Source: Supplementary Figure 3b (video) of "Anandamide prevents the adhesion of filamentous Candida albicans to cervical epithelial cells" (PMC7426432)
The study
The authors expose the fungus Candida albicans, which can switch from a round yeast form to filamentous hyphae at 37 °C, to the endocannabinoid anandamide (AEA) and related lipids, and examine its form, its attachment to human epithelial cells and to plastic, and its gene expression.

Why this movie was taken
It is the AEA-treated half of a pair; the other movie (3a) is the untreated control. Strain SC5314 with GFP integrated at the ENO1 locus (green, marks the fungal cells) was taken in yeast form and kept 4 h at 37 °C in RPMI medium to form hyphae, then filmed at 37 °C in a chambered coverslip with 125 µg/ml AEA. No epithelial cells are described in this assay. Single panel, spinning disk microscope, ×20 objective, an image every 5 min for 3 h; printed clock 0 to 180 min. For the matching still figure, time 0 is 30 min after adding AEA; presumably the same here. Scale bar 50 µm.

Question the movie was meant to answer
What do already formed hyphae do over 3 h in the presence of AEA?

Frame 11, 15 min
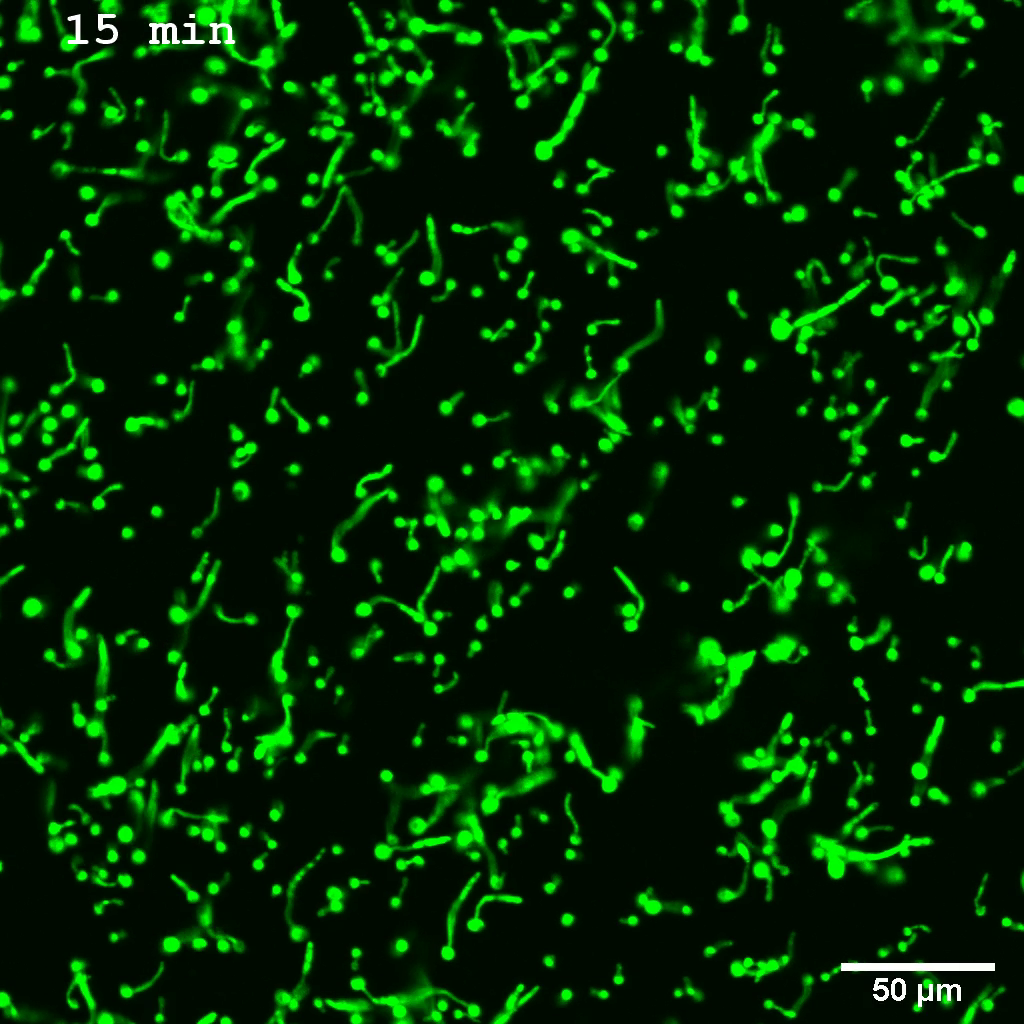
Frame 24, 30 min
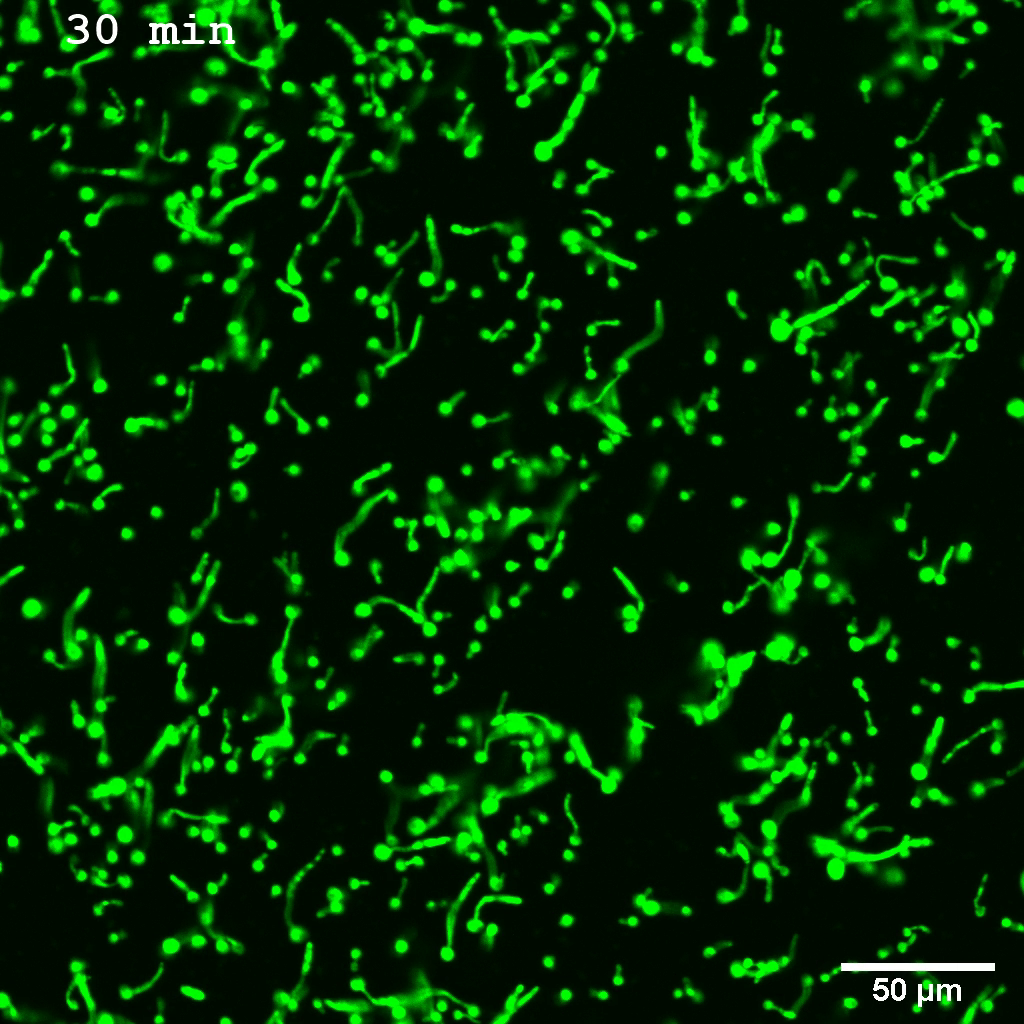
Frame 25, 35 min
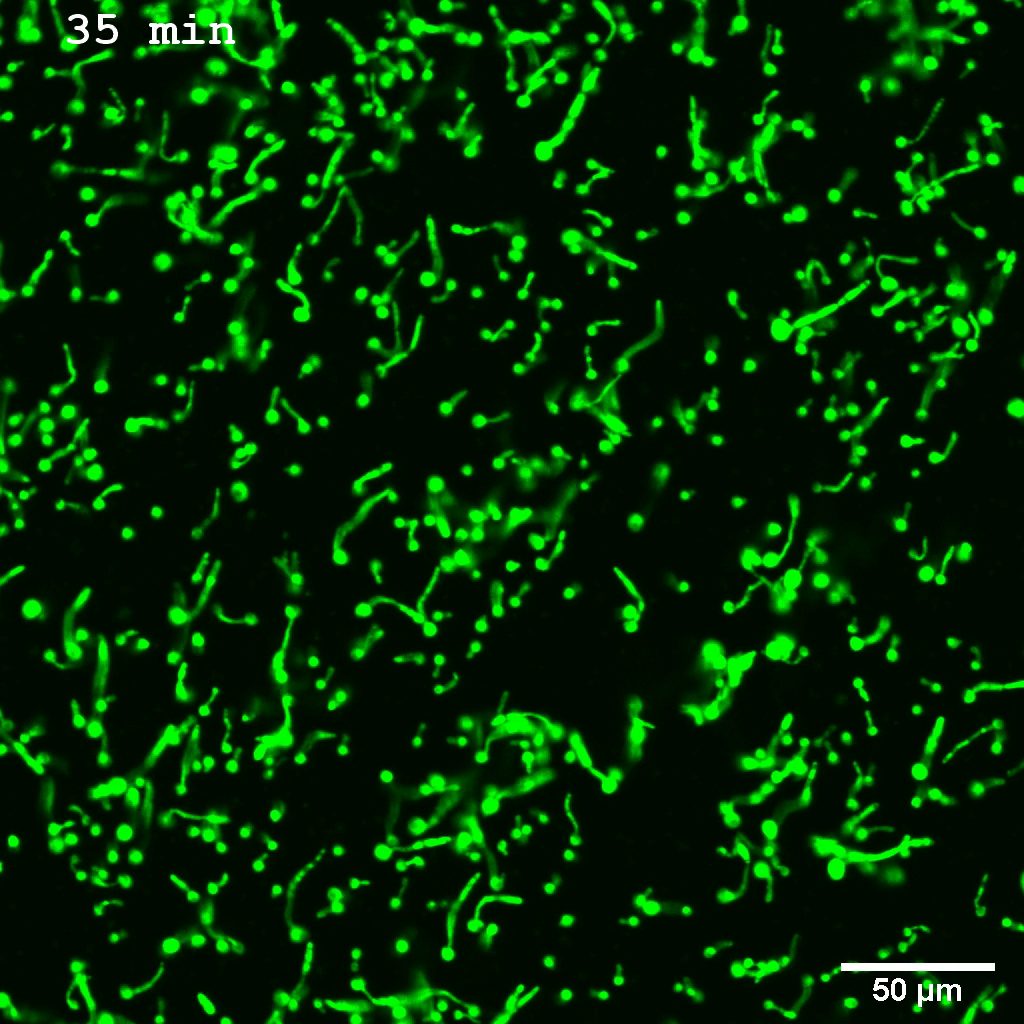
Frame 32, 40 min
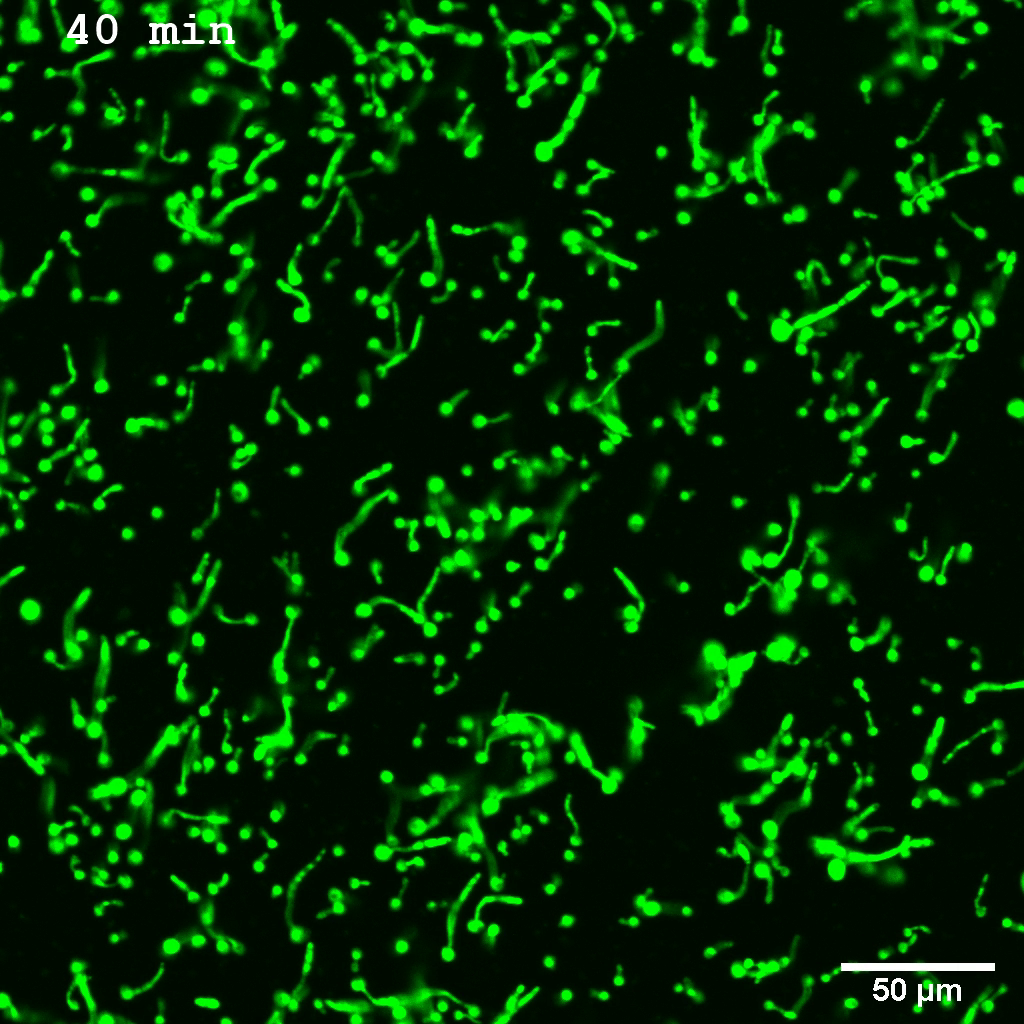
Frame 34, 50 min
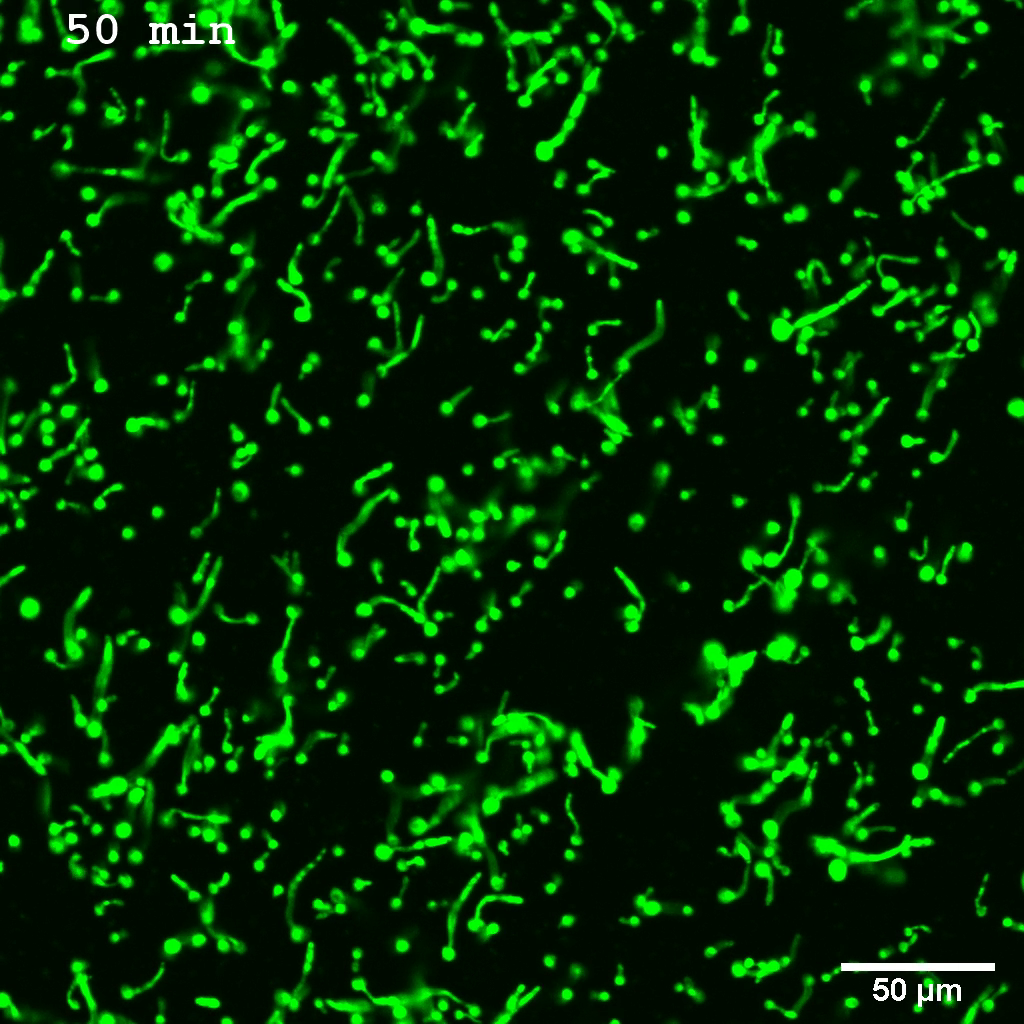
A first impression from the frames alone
Fate splits by filament state: long hyphae stay arrested while short tubes and some round cells grow. Several long, flat hyphae keep their tips within about 1 µm for almost 3 h, while shorter tubes lengthen and a few round cells make new tubes in the same medium. The reverse might be expected, because established hyphae already have an active tip. AEA may preferentially damage the tip apparatus of fast-growing hyphae, or cells that were late to polarise may have been spared. Alternatively, the long hyphae may already have stopped before filming. The growers were chosen because they grew, so the link with length is not yet measured without bias.

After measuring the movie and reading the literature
Short tubes restart under anandamide; long hyphae rarely
In one field of fungus treated with the lipid anandamide, filaments were almost all still for the first half hour, after which 16 of 52 sampled short filaments grew or made a new tube but only 1 of 51 longer ones did, whereas in the untreated film long hyphae grew at least as often as short ones.

The first reader saw long hyphae under anandamide stand still while some short tubes grew, and warned that the growers were chosen because they grew. I segmented filaments at the start, drew samples without regard to fate, and scored them afterwards.

First the limits. There is one treated and one control field, scored by one person who could see tube length. My fully automatic score showed no length trend, because settling cells and neighbours are read as growth. No second treated field, z-stack, viability dye or pre-drug filming exists.

Within those limits the observation holds. The named long filaments overlie themselves from 15 to 180 minutes. Of 52 objects under 12 µm, 12 grew and 4 made a new tube; of 51 longer ones, one grew. With uncertain cases counted as arrested p=0.002; with the least favourable assignment p=0.013, or near 0.05 at other cuts. This is a bias, not a split: 24 short tubes stayed arrested, and four longish filaments left out as clumped grew late.

Growth was delayed. In the second draw none of 44 filaments had clearly lengthened by 35 minutes; of 17 growers followed singly, one was slightly longer by then. The growers were therefore mostly still at first rather than spared from the start.

Geometry is the main rival. Blurred, probably tilted, short tubes grew in 10 of 17 cases, sharp ones in 2 of 18. The same link appears without drug: 3 of 9 against 0 of 11. Length still matters after stratifying (p=0.0006 to 0.002), but chiefly among blurred tubes; among sharp tubes alone the contrast is weak.

In the control, 6 to 12 of 19 long hyphae extended in 30 minutes, against 4 to 5 of 22 short ones. So the drug's clearest mark is on long hyphae: 6 of 19 untreated against 0 of 22 treated. Stillness of short tubes early on is not demonstrably due to the drug (4 of 22 against 0 of 22, p=0.11), and late germination, known for small cells, may explain part of their later growth.

The favoured explanation is a general pause followed by restart mainly in cells early in filamentation. Its cause is untested. Damage to the tip apparatus is not shown, and beading also occurs in controls.

The paper already says 'most of the hyphae ceased growing', with brightfield stills to 90 minutes. I found neither length dependence nor delayed growth there, or in the related passages opened.

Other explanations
(1) Geometry or focus, with short projected length hiding tilted tubes, or tubes lying down mimicking growth (about 25% as main cause). FOR: only 2 of 18 sharp short AEA tubes grew. The same occurs without drug: 0 of 11 sharp short control tubes vs 3 of 9 blurred, so this link is not AEA-specific. Among sharp tubes alone the AEA length contrast is weak: 2 of 18 short, 0 of 23 long. AGAINST: blurred long tubes rarely grow (1 of 17), and new tubes arise on cells.
(2) Ordinary late germination regardless of AEA (about 15%, may coexist). FOR: short control tubes are also mostly still for 30 min (17 of 22); small cells germinate later. AGAINST: does not explain why long hyphae stay still.
(3) Long hyphae stopped before AEA (about 10%). FOR: 7 of 19 long control hyphae did not extend in 30 min; time 0 is presumably 30 min after AEA. AGAINST: 6 to 12 of 19 did.
(4) First reader's selection: rejected as sole cause by fate-independent draws.
(5) Drift or repeated frames: rejected.
(6) Beading as damage: not supported; control hyphae also show bright and dark segments.

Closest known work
Nearest: PMC7426432 (opened; source), same movie, most hyphae cease growing. Left as new: in this one field, late growth is commoner in short filaments (16 of 52) than longer ones (1 of 51), after a delay. PMC13514643 (passages opened): AEA on non-albicans Candida, membrane effects; cites the source for C. albicans; no single-filament fate seen. PMC9130707 (passages opened): small C. albicans cells form germ tubes later; no AEA; supports the late-germination rival. PMC3075580 (passages opened): eed1 mutants start germ tubes but do not extend them; genetic, not drug recovery. PMC5515890 (passages opened): drugs blocking hyphal extension through endocytosis; no fate by starting length seen. Searches showed no match in titles or openings; that is limited evidence.

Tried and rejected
Automatic extension against length: no trend, judged contaminated. Its early window also flagged about 7-12% of unambiguous objects as extended between 10 and 30 min, against the 'all still' reading; these were not individually verified. Automatic timing of 108 thin extensions (median half-time near 75 min, about 20% of final length present at 35 min) includes arriving cells, so onset was rechecked on 17 individual growers. Presence at frame 1 did not separate short growers from arrested (4 of 13 vs 7 of 26), nor did mean brightness (p=0.17). Tube sharpness did (p=0.003), prompting checks. Control beyond about 60 min was too crowded to track.

